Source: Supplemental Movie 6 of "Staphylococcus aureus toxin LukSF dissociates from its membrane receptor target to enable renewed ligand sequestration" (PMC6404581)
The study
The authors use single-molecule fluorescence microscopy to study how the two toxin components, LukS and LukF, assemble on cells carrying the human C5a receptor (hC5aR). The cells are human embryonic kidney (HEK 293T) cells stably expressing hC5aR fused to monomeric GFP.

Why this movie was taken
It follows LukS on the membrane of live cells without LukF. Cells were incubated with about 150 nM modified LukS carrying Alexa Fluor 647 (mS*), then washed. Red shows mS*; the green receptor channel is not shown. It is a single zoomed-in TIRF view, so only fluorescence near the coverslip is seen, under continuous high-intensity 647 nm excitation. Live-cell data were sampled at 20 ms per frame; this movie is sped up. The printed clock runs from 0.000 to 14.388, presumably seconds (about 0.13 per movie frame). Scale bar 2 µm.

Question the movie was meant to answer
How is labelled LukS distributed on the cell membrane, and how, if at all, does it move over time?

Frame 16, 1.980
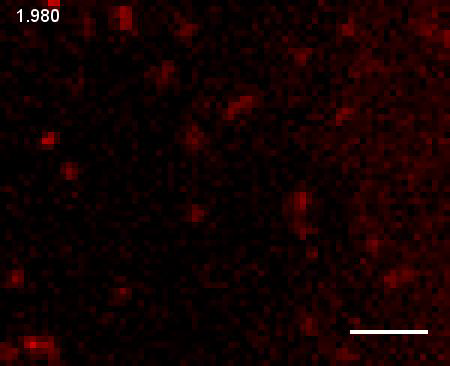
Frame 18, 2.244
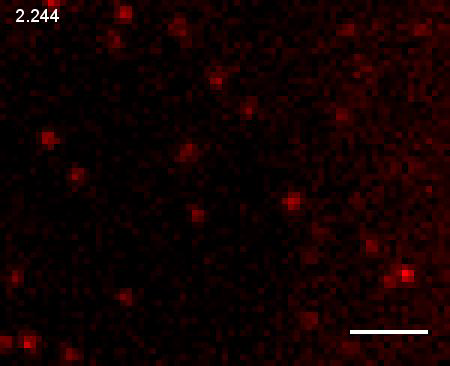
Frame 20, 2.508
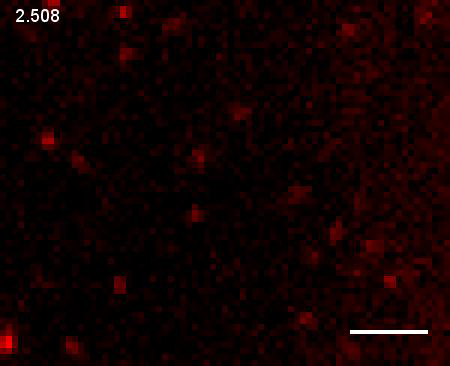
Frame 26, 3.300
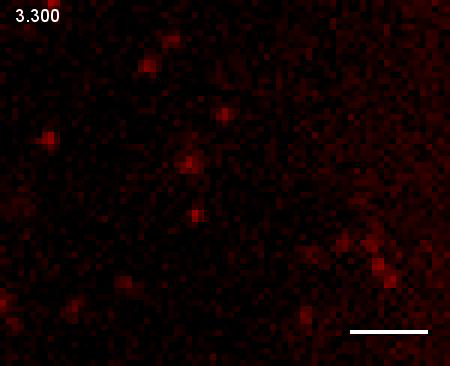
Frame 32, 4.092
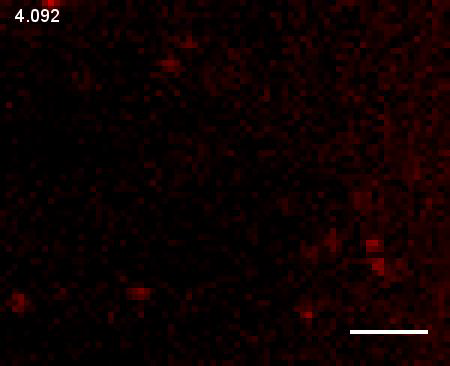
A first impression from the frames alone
Two LukS foci seem to move together, first one way and then back, while other foci stay still. Seen: between about 3.30 and 4.09 both foci shift right by roughly 0.5 µm, and by 4.49 both are back left by roughly 0.6 µm. Their order (one lower-left, one upper-right) looks the same before and after, although they overlap from 3.56 to 3.83. The held lower-right focus does not make these moves, so whole-cell drift does not explain them. The notes record meeting and parting, but not this shared displacement. Inference: the pair may ride on one mobile patch, such as a receptor cluster, a raft or actin-bounded domain, or a moving membrane fold or vesicle. That would differ from two independent molecules overlapping by chance. Identities are uncertain through the overlap, and only a few sampled frames support the claim.

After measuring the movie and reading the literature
Two toxin spots' joint sway is probably chance
In one pair of LukS spots on one live cell, both swing right and then left for about a second, but they move oppositely in the other direction and no other close pair shows a convincing repeat, so chance agreement between wandering neighbours is more likely than a shared moving patch.

Say first what could not be tested: the original 20 ms recording with the receptor overlaid was not available. Everything here concerns one pair of spots in one cell, sampled every 132 ms.

LukS carrying Alexa 647 marks mobile and immobile spots on HEK cells with the C5a receptor. The first reader saw two neighbours move right and then left together and suggested a shared moving patch.

The movement is seen. Two-emitter fits put both foci 0.54 and 0.44 µm to the right between frames 26 and 32, then 0.62 and 0.74 µm back by frame 35. Four near-stationary spots rule out drift, and frames are not repeated.

The shared patch is not supported. Steps agree in x (r 0.80) but oppose in y (r -0.58), and separation varies from 0.36 to 0.95 µm. Taking both directions together, r is 0.28-0.32 with p 0.06-0.10, and 22% of synthetic independent pairs do as well. The x agreement leans on frames 33-35 (0.41 without them) and on unprovable identities (0.25-0.42 if swapped).

Several results count against chance. With direction left free, p is still 0.005-0.025, and box simulations give 0.006-0.014. In 15-step windows none of 81 track pairs in this movie matches it. Only 2 close mobile pairs here are long enough to compare.

Selection and lack of a group effect weigh the other way. With the same statistic, 3 of 55 mobile pairs in this movie and 2 of 6 in Movie 7 reach r 0.80 in some 9-step window, none of them close. Close mobile pairs average -0.07 in Movie 5 (34 pairs) and 0.03 in receptor Movie 4 (13 pairs). Injected shared motion raises these to 0.42 and 0.47, so the group test can see sharing. One pair in each movie passes the one-direction threshold.

Companionship may reflect a bounded area: the foci meet and part until one vanishes near frame 47, and the survivor stays within 0.44 by 0.18 µm. But free diffusion gives such companionship in 3-23% of runs, depending on step size and limit. Cause is untested.

The paper reports single-focus mobility and confinement; I found no pair analysis in its text passages, Figs. 2-3 or Figs. S3-S6. The nearest opened work is codiffusion of merged dopamine receptors.

Verdict: a real coincidence of steps in one pair, most likely independent neighbours (about 70%); a one-axis sway remains possible.

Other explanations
1. Moving patch, raft, cluster or fold carrying both foci: about 15%. For: x r 0.75-0.80, p 0.005-0.025 with direction free. Against: opposite y motion, changing separation, vector correlation at chance, no group effect in Movies 4 and 5. A one-axis sway (for example a membrane fold) tolerates the y mismatch and is not excluded.
2. Identity mix-up during overlap as the main cause: about 10%, and it may contribute more often. For: swaps cut x r to 0.25-0.42 at 132 ms spacing. Against: r stays 0.78 without the blurred steps; the swaps cannot be decided.
3. Two-emitter fit artefact as sole cause: about 4%. Synthetic null gives mean r about +0.1, and 3% (2 of 60) reach x r >= 0.75; the foci are resolved in frames 31-34.
4. Drift or repeated frames: about 1%. Stationary foci do not move; every successive frame differs.
A fixed corral around two independent foci is a variant of the best explanation. It would explain companionship, not correlated steps. Evidence is mixed: free diffusion keeps a pair within 950 nm for 21 frames in 3-11% of runs, and within 1,100 nm in 8-23%. The survivor covers 0.44 x 0.18 µm with a flat MSD near 0.06 µm², but that is one 11-frame track.

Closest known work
Nearest opened paper: PMC5913388. Single dopamine D2 receptors, also class-A GPCRs, colocalise within 220 nm and codiffuse (example 333 ms; dimer lifetime 68 ms; incidental encounters 19 ms; 200 events). Same: transient meetings of receptor molecules in TIRF. Different: that is codiffusion while merged; the claim here is joint motion while 0.4-0.9 µm apart.
- PMC6404581 (opened, source): single-focus diffusion and confinement; no pair analysis found.
- PMC5500227 (opened, passages): channels in HEK cells confined by cortical actin; no paired motion in passages read.
- PMC3536804 (opened, passages): epsilon-toxin receptor confined in rafts and hopping between them; single-particle.
- PMC12241495 (abstract only): concurrent diffusion of acetylcholine receptor and cholesterol.
- ErbB1 domain co-confinement is recalled from memory; searches did not return it.
Left as new: only an unproven one-pair, one-axis sway.

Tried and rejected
- First two-emitter fit printed nothing, probably a timeout; replaced by a downsampled fixed-width fit.
- Locating Movie 6 inside Movie 5 to recover 20 ms data: best match score 0.29, rejected.
- Drift, identity swaps, left/right label sorting, reflecting-box walkers, leave-outs and fit artefact tested.
- Fixed-axis base rate was not the same statistic as a free direction; repeated with free direction.
- Receptor Movie 4 first left unmeasured; measured, with an injected-motion control for Movies 4 and 5.
- Base rates come from an automatic tracker that lost this pair's second member during overlap, so pair and base rate are not measured identically. Windows overlap and pairs share tracks, so counts are not independent.

